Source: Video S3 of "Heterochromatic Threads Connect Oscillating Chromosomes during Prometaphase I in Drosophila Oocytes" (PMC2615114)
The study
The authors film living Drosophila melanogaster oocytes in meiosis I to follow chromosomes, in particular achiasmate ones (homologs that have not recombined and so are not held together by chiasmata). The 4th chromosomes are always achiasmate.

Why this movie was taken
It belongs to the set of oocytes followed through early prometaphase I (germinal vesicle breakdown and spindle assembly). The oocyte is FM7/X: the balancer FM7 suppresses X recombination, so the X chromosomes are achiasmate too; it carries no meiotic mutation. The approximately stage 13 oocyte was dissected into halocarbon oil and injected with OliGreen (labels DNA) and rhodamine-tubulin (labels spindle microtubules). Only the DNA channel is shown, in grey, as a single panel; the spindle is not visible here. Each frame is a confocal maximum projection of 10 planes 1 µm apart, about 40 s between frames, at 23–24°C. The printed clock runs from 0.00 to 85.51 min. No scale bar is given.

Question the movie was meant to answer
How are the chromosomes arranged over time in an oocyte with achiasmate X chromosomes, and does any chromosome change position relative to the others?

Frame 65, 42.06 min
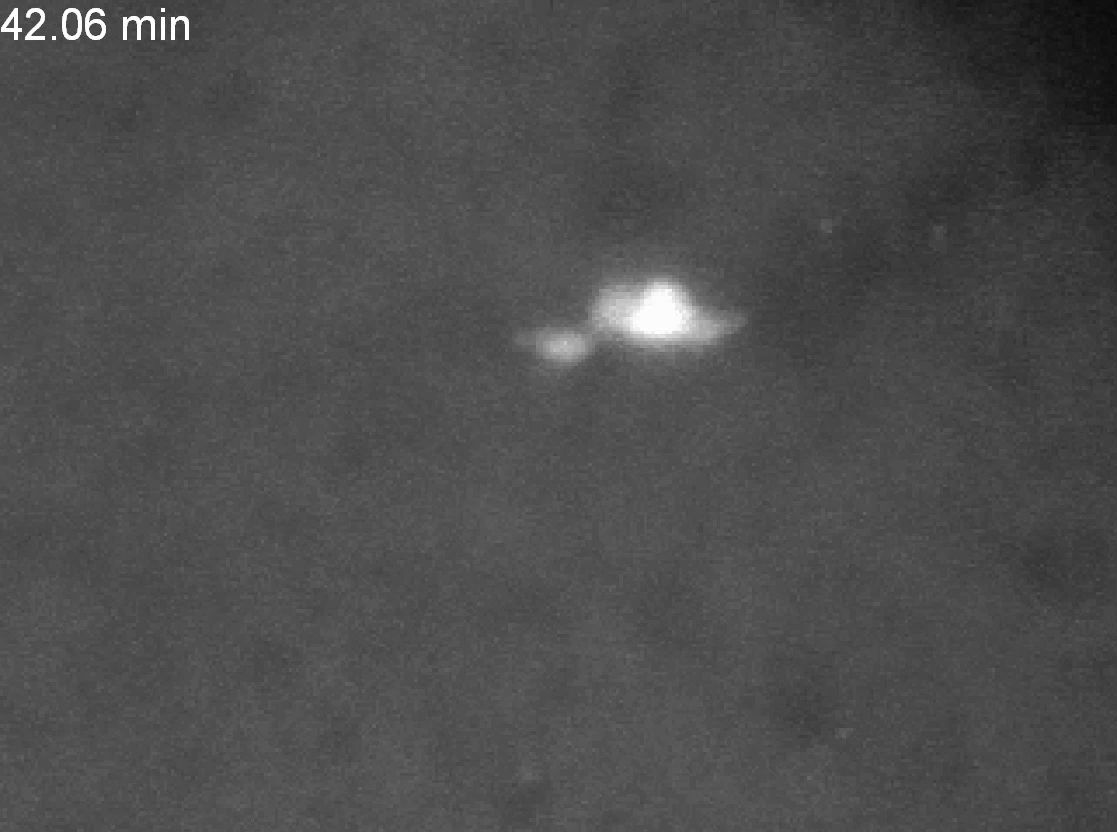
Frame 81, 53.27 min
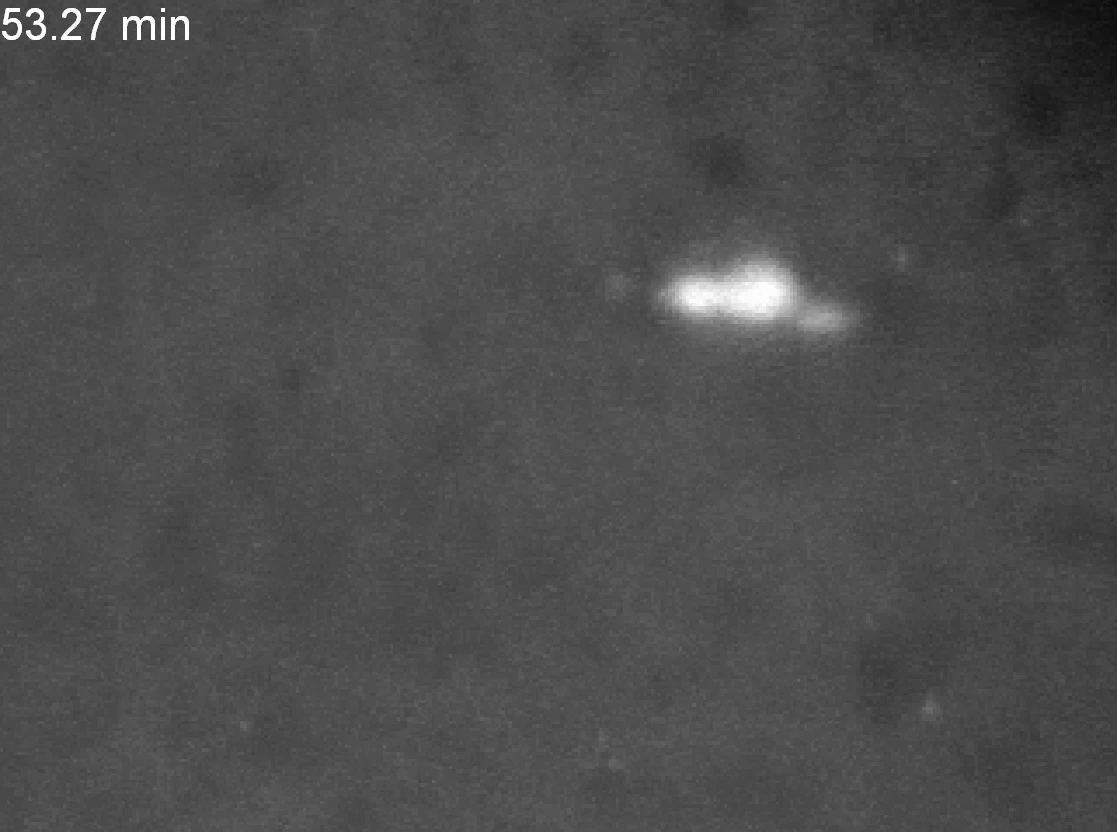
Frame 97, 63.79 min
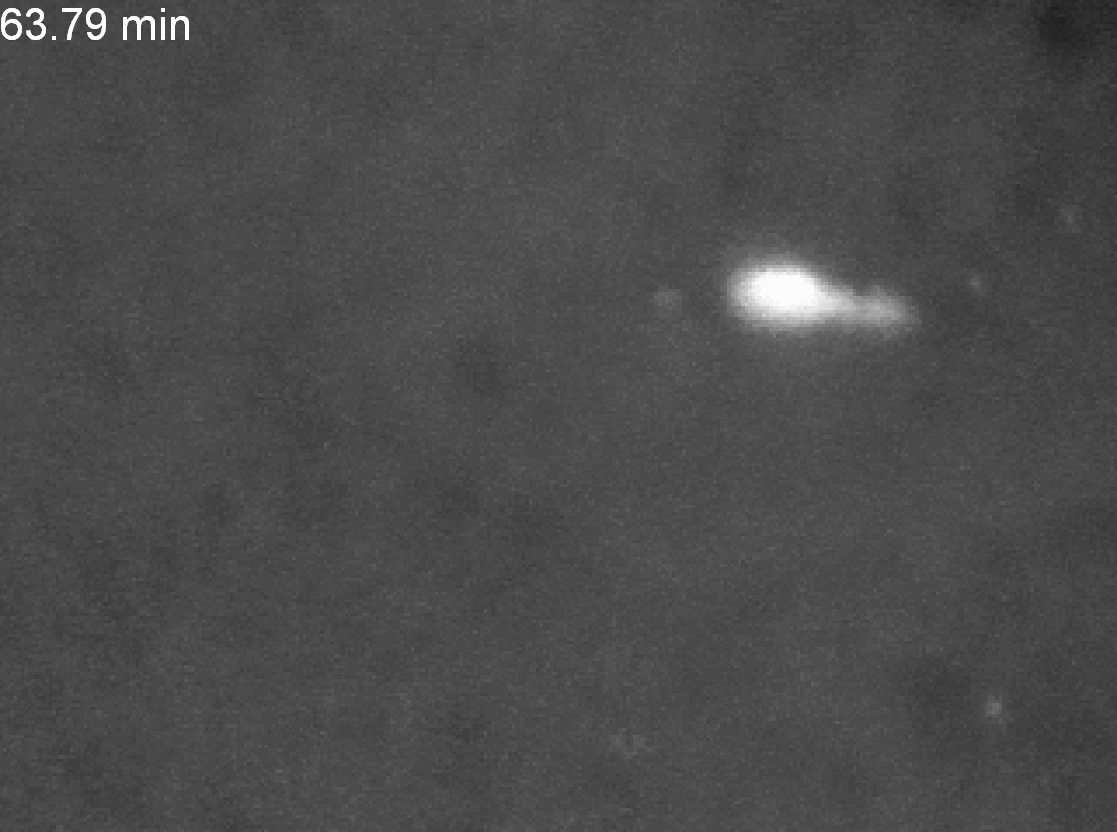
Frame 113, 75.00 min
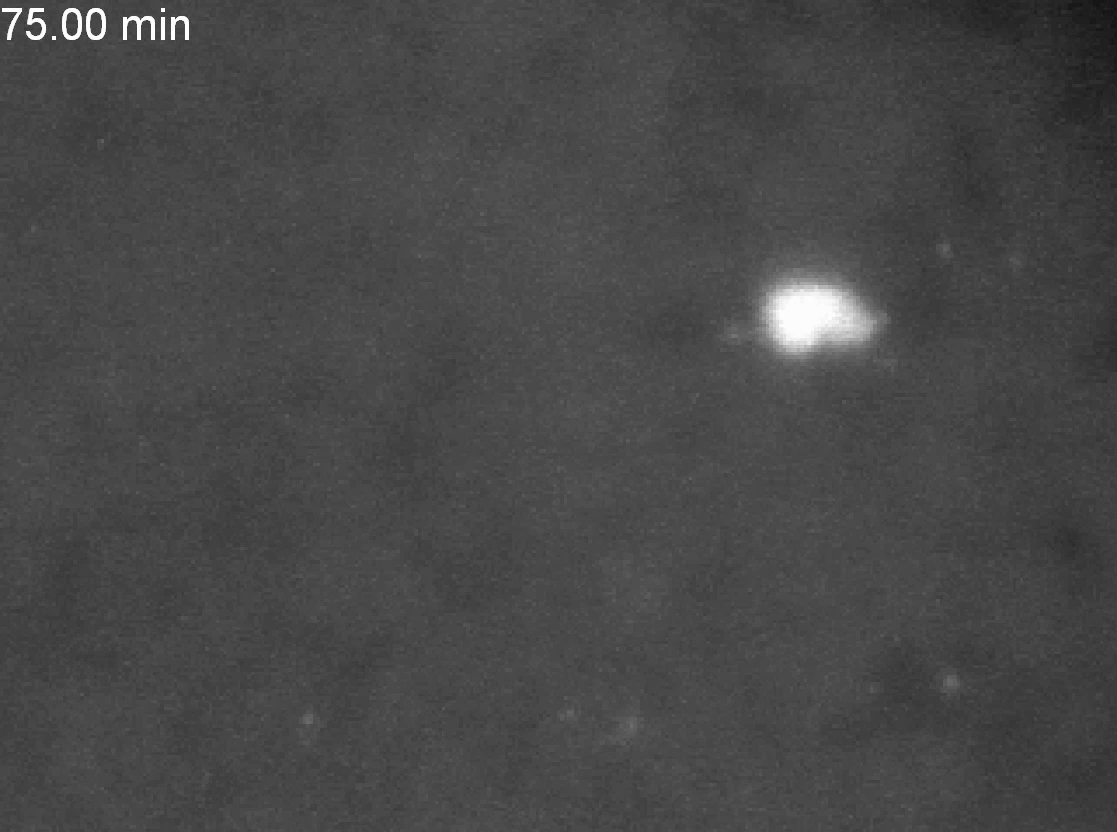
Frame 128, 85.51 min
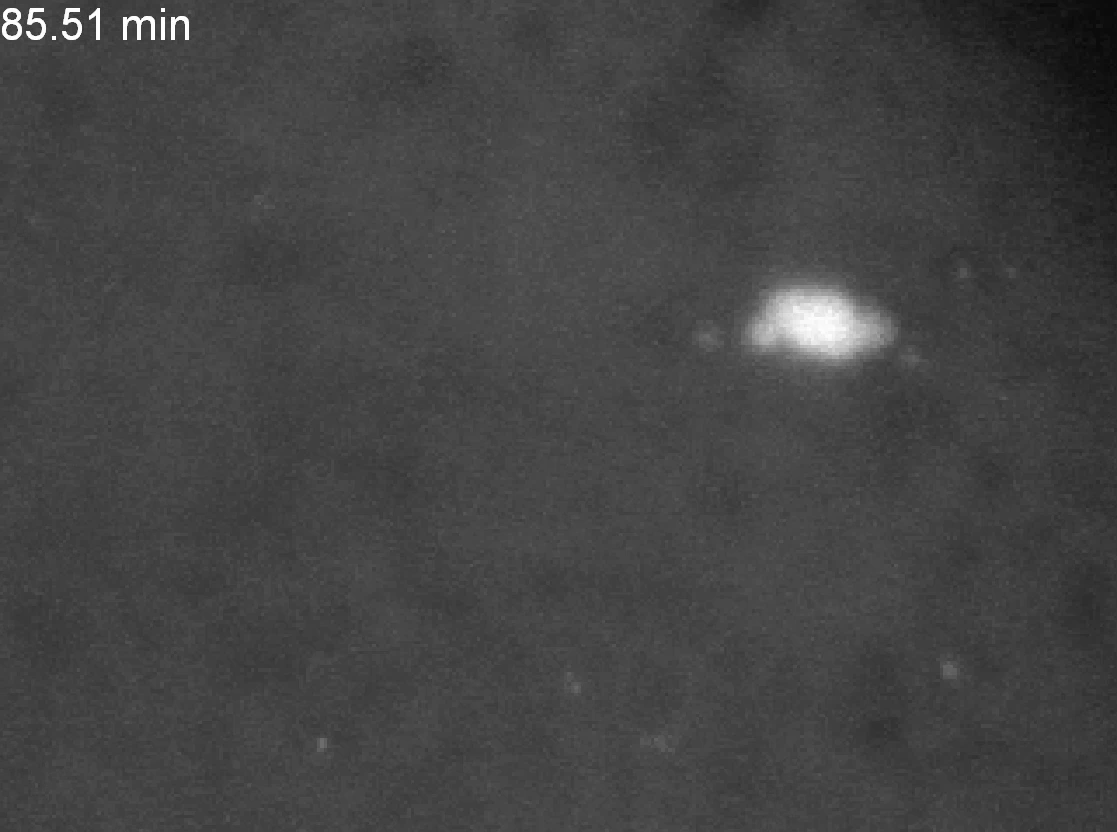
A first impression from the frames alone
Both probable Xs appear to share the cortexward half after having been on opposite sides. Seen: at 64.5 min the cortexward body is a thin taper. By 67.3 min it is rounder and brighter. The notes measured its share of DNA signal rising from about 14% to about 24% while the central mass lost a similar amount and the total stayed constant. Established: X and FM7 have no chiasma here, and achiasmate homologs can lie on one side of the plate [PMC2631148]. Inference: the interior X, hidden in the autosomes since about 59 min, crossed the equator to join its partner. An apparently bi-oriented pair would then have lost that orientation and later tried again. An autosomal arm joining the body is the main alternative.

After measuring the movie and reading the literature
Unlinked X pair probably shares one spindle side
In one living fly egg cell whose two X chromosomes are not held together by crossing-over, a DNA body beside the main mass roughly doubles within one frame, which probably means that one X crossed the spindle to join its partner, as the source paper already describes in other egg cells.

What cannot be tested comes first: there is no X tag, no kinetochore label and no z-stack, so chromosome identity and orientation are inferred. The claim concerns one event in one oocyte.

In FM7/X oocytes the X homologs have no chiasma and can leave the autosomes. Here two bodies stand on opposite sides of the autosomes from about 35 min, with roughly 8-11% (right) and 10-15% (left) of the DNA signal. One X should be about 12% (general knowledge). The left body merges into the mass at about 53-55 min. The right body stays at 8-12.5% in 29 of 29 separable frames.

The reported change is real. In one interval of about 42 s the right body goes from 11% to 20%, and it is 20-24% in 6 of 6 frames 101-106; the mass loses a similar share and the total is flat. A second method agrees at the step but is erratic where body and mass overlap. No focus step appears at that moment, although one may occur six frames earlier without altering the body. Tubulin in Video S2 places the body on one half of a bipolar spindle.

The best reading is that the hidden X crossed and joined its homolog. In both oocytes where the paper identifies the Xs and I could measure them, S7 and S4, single Xs carry about 10-15% and joined pairs 24-28%. The present body is slightly smaller than those pairs, and an autosomal arm could add a similar amount; the mass also splits at frames 106-109. That rival stays open. Lost bi-orientation is untested, and a second attempt is not seen.

The faint dot opposite, probably a 4th, doubles in 9 of 9 frames 102-110 and then drops. Both 4ths may have shared the half opposite the Xs, but the second is never securely seen on the right, and a published fixed oocyte with Xs together has its 4ths apart.

The source paper's main result is this behaviour: Xs on one half in 16/19 live oocytes, crossing in 3/19, with Figures 2, 3, 4, 9 and S2. It describes this oocyte only as Xs moving to opposite sides and returning. What remains new is a probable further example, in an oocyte of the early-prometaphase set. It changes no conclusion. X-specific tags with unprojected stacks would settle it.

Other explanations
1. Autosomal chromatin joins one X, about 20%. Not excluded. For: one homolog's arm is also roughly 8-10% of the DNA (general knowledge); the mass elongates and splits in 106-109; the paper reports autosomal slippage in 11/16 such oocytes; detached non-X-sized bodies occur in S12. Against: compact, nearly detached body in 104-105; increment close to the missing left body; agreement with S7 and S4.
2. Focus or projection effect, about 6%. For: the dot on the other side brightens in the same frames; a possible focus step exists at 94-95; no slices. Against: no step at 100-101, the speck does not brighten, the mass falls with total constant, and the earlier body was stable in 29 of 29 frames.
3. Both Xs on the right all along, about 2%. Against: the left body sits on the other half-spindle at 36-49 min.

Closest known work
PMC2615114 (source, opened) is the nearest: same genotype and method, an X crosses, rejoins and retracts. What is left as new: a probable further example in this one oocyte, which the paper describes only as out to opposite sides and back in its early-prometaphase set.
PMC2631148 (opened): commentary on that result, no new data on this oocyte.
PMC4321026 (passages opened): fixed compound-chromosome oocytes, X and 4 on the same side; different genotype, no live crossing in the passages read.
PMC4207608: seen in search only, not opened.

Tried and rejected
Refocus at 100-101: not supported, though a step at 94-95 exists. Whole-image gain: rejected, mass falls and total is flat. Tracing the X inside the mass: impossible, saturated. Second 4th on the right: undecided. Shares after 106: discarded, overlap. S12 as a third control: unusable, autosomes separate. Global threshold before frame 43: failed on background gradient. S4 watershed splits the saturated mass and the paired Xs variably, so X pieces were summed.

